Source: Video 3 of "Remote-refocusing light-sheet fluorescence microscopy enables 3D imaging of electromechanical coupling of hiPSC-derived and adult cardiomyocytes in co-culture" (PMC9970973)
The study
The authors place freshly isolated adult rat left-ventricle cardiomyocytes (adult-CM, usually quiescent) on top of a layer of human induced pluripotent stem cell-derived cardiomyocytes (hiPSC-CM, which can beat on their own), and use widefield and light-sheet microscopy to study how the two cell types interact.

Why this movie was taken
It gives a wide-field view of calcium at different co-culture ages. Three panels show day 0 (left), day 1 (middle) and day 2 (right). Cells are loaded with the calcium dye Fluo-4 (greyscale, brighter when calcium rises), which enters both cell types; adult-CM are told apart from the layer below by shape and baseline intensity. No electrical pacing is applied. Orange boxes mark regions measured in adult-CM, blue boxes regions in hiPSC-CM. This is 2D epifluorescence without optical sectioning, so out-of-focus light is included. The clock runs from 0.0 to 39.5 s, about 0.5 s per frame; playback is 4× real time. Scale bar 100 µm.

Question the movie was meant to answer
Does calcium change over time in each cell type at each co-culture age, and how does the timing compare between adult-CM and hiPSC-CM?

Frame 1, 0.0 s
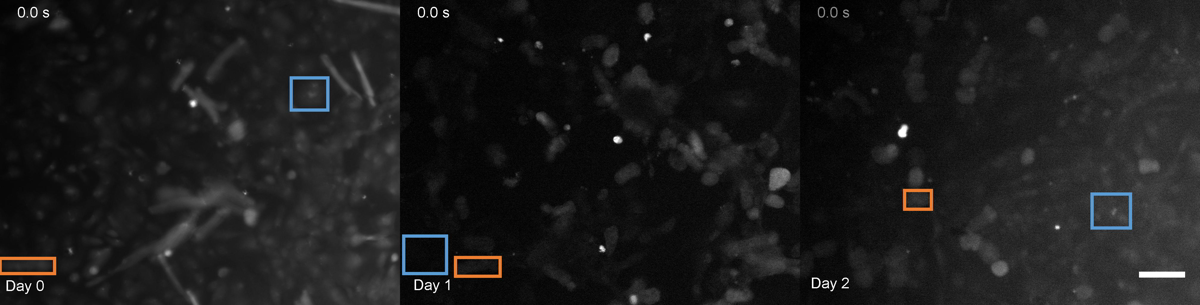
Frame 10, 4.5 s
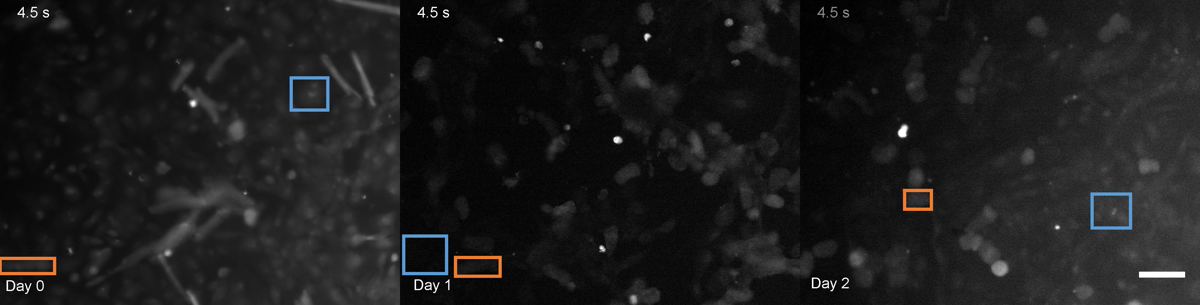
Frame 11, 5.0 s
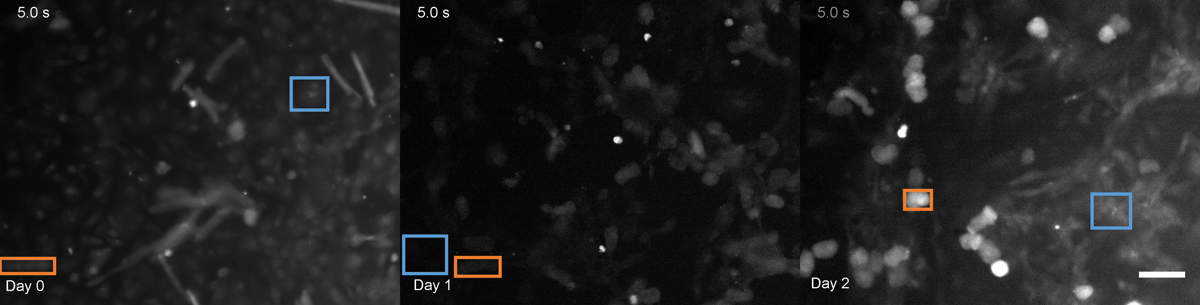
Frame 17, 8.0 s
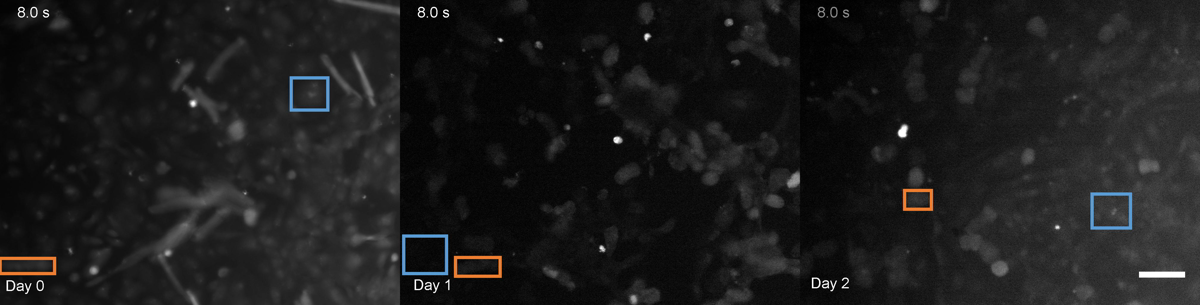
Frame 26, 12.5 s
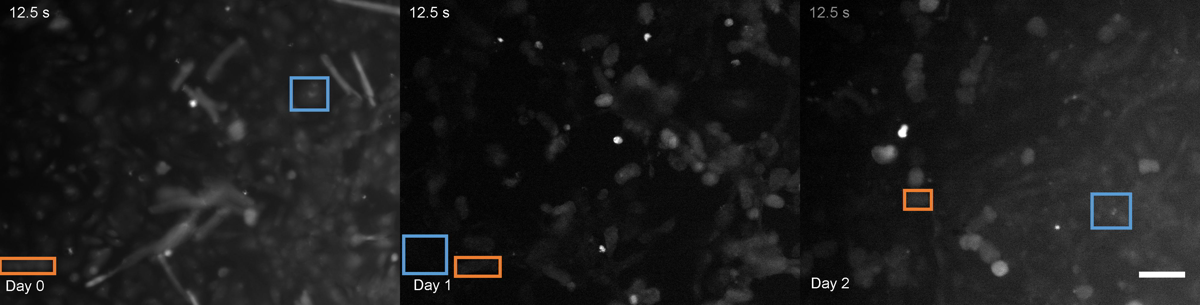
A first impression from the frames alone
A day 1 cell oscillates slowly with a period of about 5 s and runs through the shared beat without losing phase. Seen: in the close-ups this cell swells and fades gradually over several frames, unlike the brief flares around it. It is brightest near 0-1, 5-5.5, 10-11, 14.5, 19, 24.5, 29.5-31, 34.5 and 39.5 s, and dimmest near 3, 8, 13, 21.5, 27, 32 and 36-37 s. Its neighbours surge at 15.0 s, yet it gains little and its next maximum comes on schedule. The notes treated its weak response as a refractory store; the whole movie suggests an independent oscillator instead. Known: ryanodine-receptor waves, IP3-driven release and a membrane pacemaker can all make calcium oscillate. Inference: it may be an uncoupled, overloaded myocyte with nearly continuous slow waves, or a non-myocyte with IP3-type oscillations. The maximum sometimes seems to end at the lower tip, so each cycle may be a slow sweep. Caution: at 0.5 s sampling, a real rhythm close to 2 Hz could alias to about 5 s.

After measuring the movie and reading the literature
Two day 1 cells keep their own rhythm
In one field of a one-day-old heart-cell co-culture, two cells pulse with calcium on their own clocks of about 4.8 and 5.5 seconds and show no full response when the network fires together, although the single beat tests only one of them fairly because it reached the other just as it was peaking.

The limit comes first: the day 1 panel contains one network beat, and for the cell in question it came at the wrong moment to be informative. It arrived at 15.0 s, when the cell was due to peak (phase 0.965). Ignoring the beat and being reset by it would look the same, so the claim that the cell ran through without losing phase is true as a description and weak as evidence.

The rhythm itself is real. One elongated cell, about 63 µm long, swells and fades over eight peaks at a mean interval of 4.77 s with 4% variation. Pixels sharing its trace outline that cell alone. Brightening starts near the middle and reaches the lower tip about 0.8 s later, an apparent 35-39 µm/s. At the beat it gained 21 grey levels where 2-8 were expected, but its surroundings gained a median of 26, so stray light suffices while a partial response stays possible.

A second day 1 cell, with a 5.4-5.5 s period, was hit at mid-cycle (phase 0.47). Its timing did not shift detectably (-0.41 to +0.61 s). It brightened by 12 levels, a quarter of its own swing, graded from the side of a bright neighbour; a full transient is excluded, a small one is not. Of 14 sampled off-beat cells, 9 jumped with the beat and 5 did not: these two and three less regular ones.

What makes the rhythm is untested. The best guess, at about 55%, is an uncoupled adult myocyte with store-release waves. Against it, the rise is as slow as the fall and no shortening was measured. An uncoupled hiPSC-CM, whose transients are slow and rounded in Supplementary Fig. 6, a refractory coupled cell and a non-myocyte remain open. Aliasing is unlikely but possible: it needs beat jitter near 1.3%.

It was not found in the four other movies; in Video 2 an injected 4.8 s mover was recovered and no real one seen, though a motionless oscillator would be missed. The paper does not describe such cells. Figure 4 plots only chosen synchronous boxes, and one "coupled" arrow has its tip on this cell, perhaps meaning its neighbour. Injured rat myocytes with asynchronous waves that ignore stimulation are known (PMC9842683). Only the setting is new, in two cells of one field. Imaging at 20 Hz across several beats, with a species-specific marker, would decide.

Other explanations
1. Uncoupled hiPSC-CM with its own pacemaker: about 12%. For: Supplementary Fig. 6 shows slow, rounded hiPSC-CM transients. Against: 63 µm sausage shape like the adult cells.

2. Coupled but refractory or partly responding, including reset to peak: about 12%. For: beat at phase 0.965; +21 levels at 15.0 s not wholly separable from stray light. Against: the sausage neighbour, about 2 s after its own flare, and another cell about 1.3 s after, responded fully (+105, +80).

3. Non-myocyte with IP3-type oscillations: about 10%. For: slow symmetric form, no shortening. Against: shape. Untested.

4. Aliasing of 1.79 or 2.21 Hz: about 8%. Exposures of 5-200 ms would keep 70-80% of such a signal. Against: needs beat jitter of only 1.2-1.3% (the jitter line in a check used a wrong formula), whereas 11 of 12 other sampled sites vary by 7-27% (one, with very few intervals, shows 2%); true speed would be about 300-410 µm/s.

5. Stray light, drift or bleaching as the source of the rhythm: under 3%; the correlated area is the cell alone.

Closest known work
Nearest: PMC9842683 (opened, passages): saponin-injured myocytes in perfused rat hearts have asynchronous waves, slowing from 131 to 23 per min with longer decay, unresponsive to stimulation, attributed to gap-junction uncoupling. Same: independent waves, no response to the beat. Different: here about 12.5 per min, 35-39 µm/s, regular, no deliberate injury. PMC5852542 (opened, passages): spontaneous waves in isolated overloaded rat myocytes, no beating neighbours. PMC7058634 (opened, passages): theory of myocyte calcium oscillation and entrainment, about 2.5 Hz. PMC9970973 (source, opened): coupling. Left as new: only the setting, two regular slow oscillators in one field of adult/hiPSC co-culture.

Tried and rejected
Phase preservation in the target as proof of independence: rejected (beat at phase 0.965). "No response at all" in the second cell: narrowed to no full transient (+12 of 45). Non-response as unique to regular cells: rejected, three irregular sites also did not jump. Day 0 cell as a phase test: predicted 31.6 s, seen 31.0 s, not decisive. Shortening: inconclusive. A first motion search in Video 2 lacked a control and was redone with an injected one. Local-maximum search did not list the target among its top hits and was replaced by the per-pixel map. One script failed.

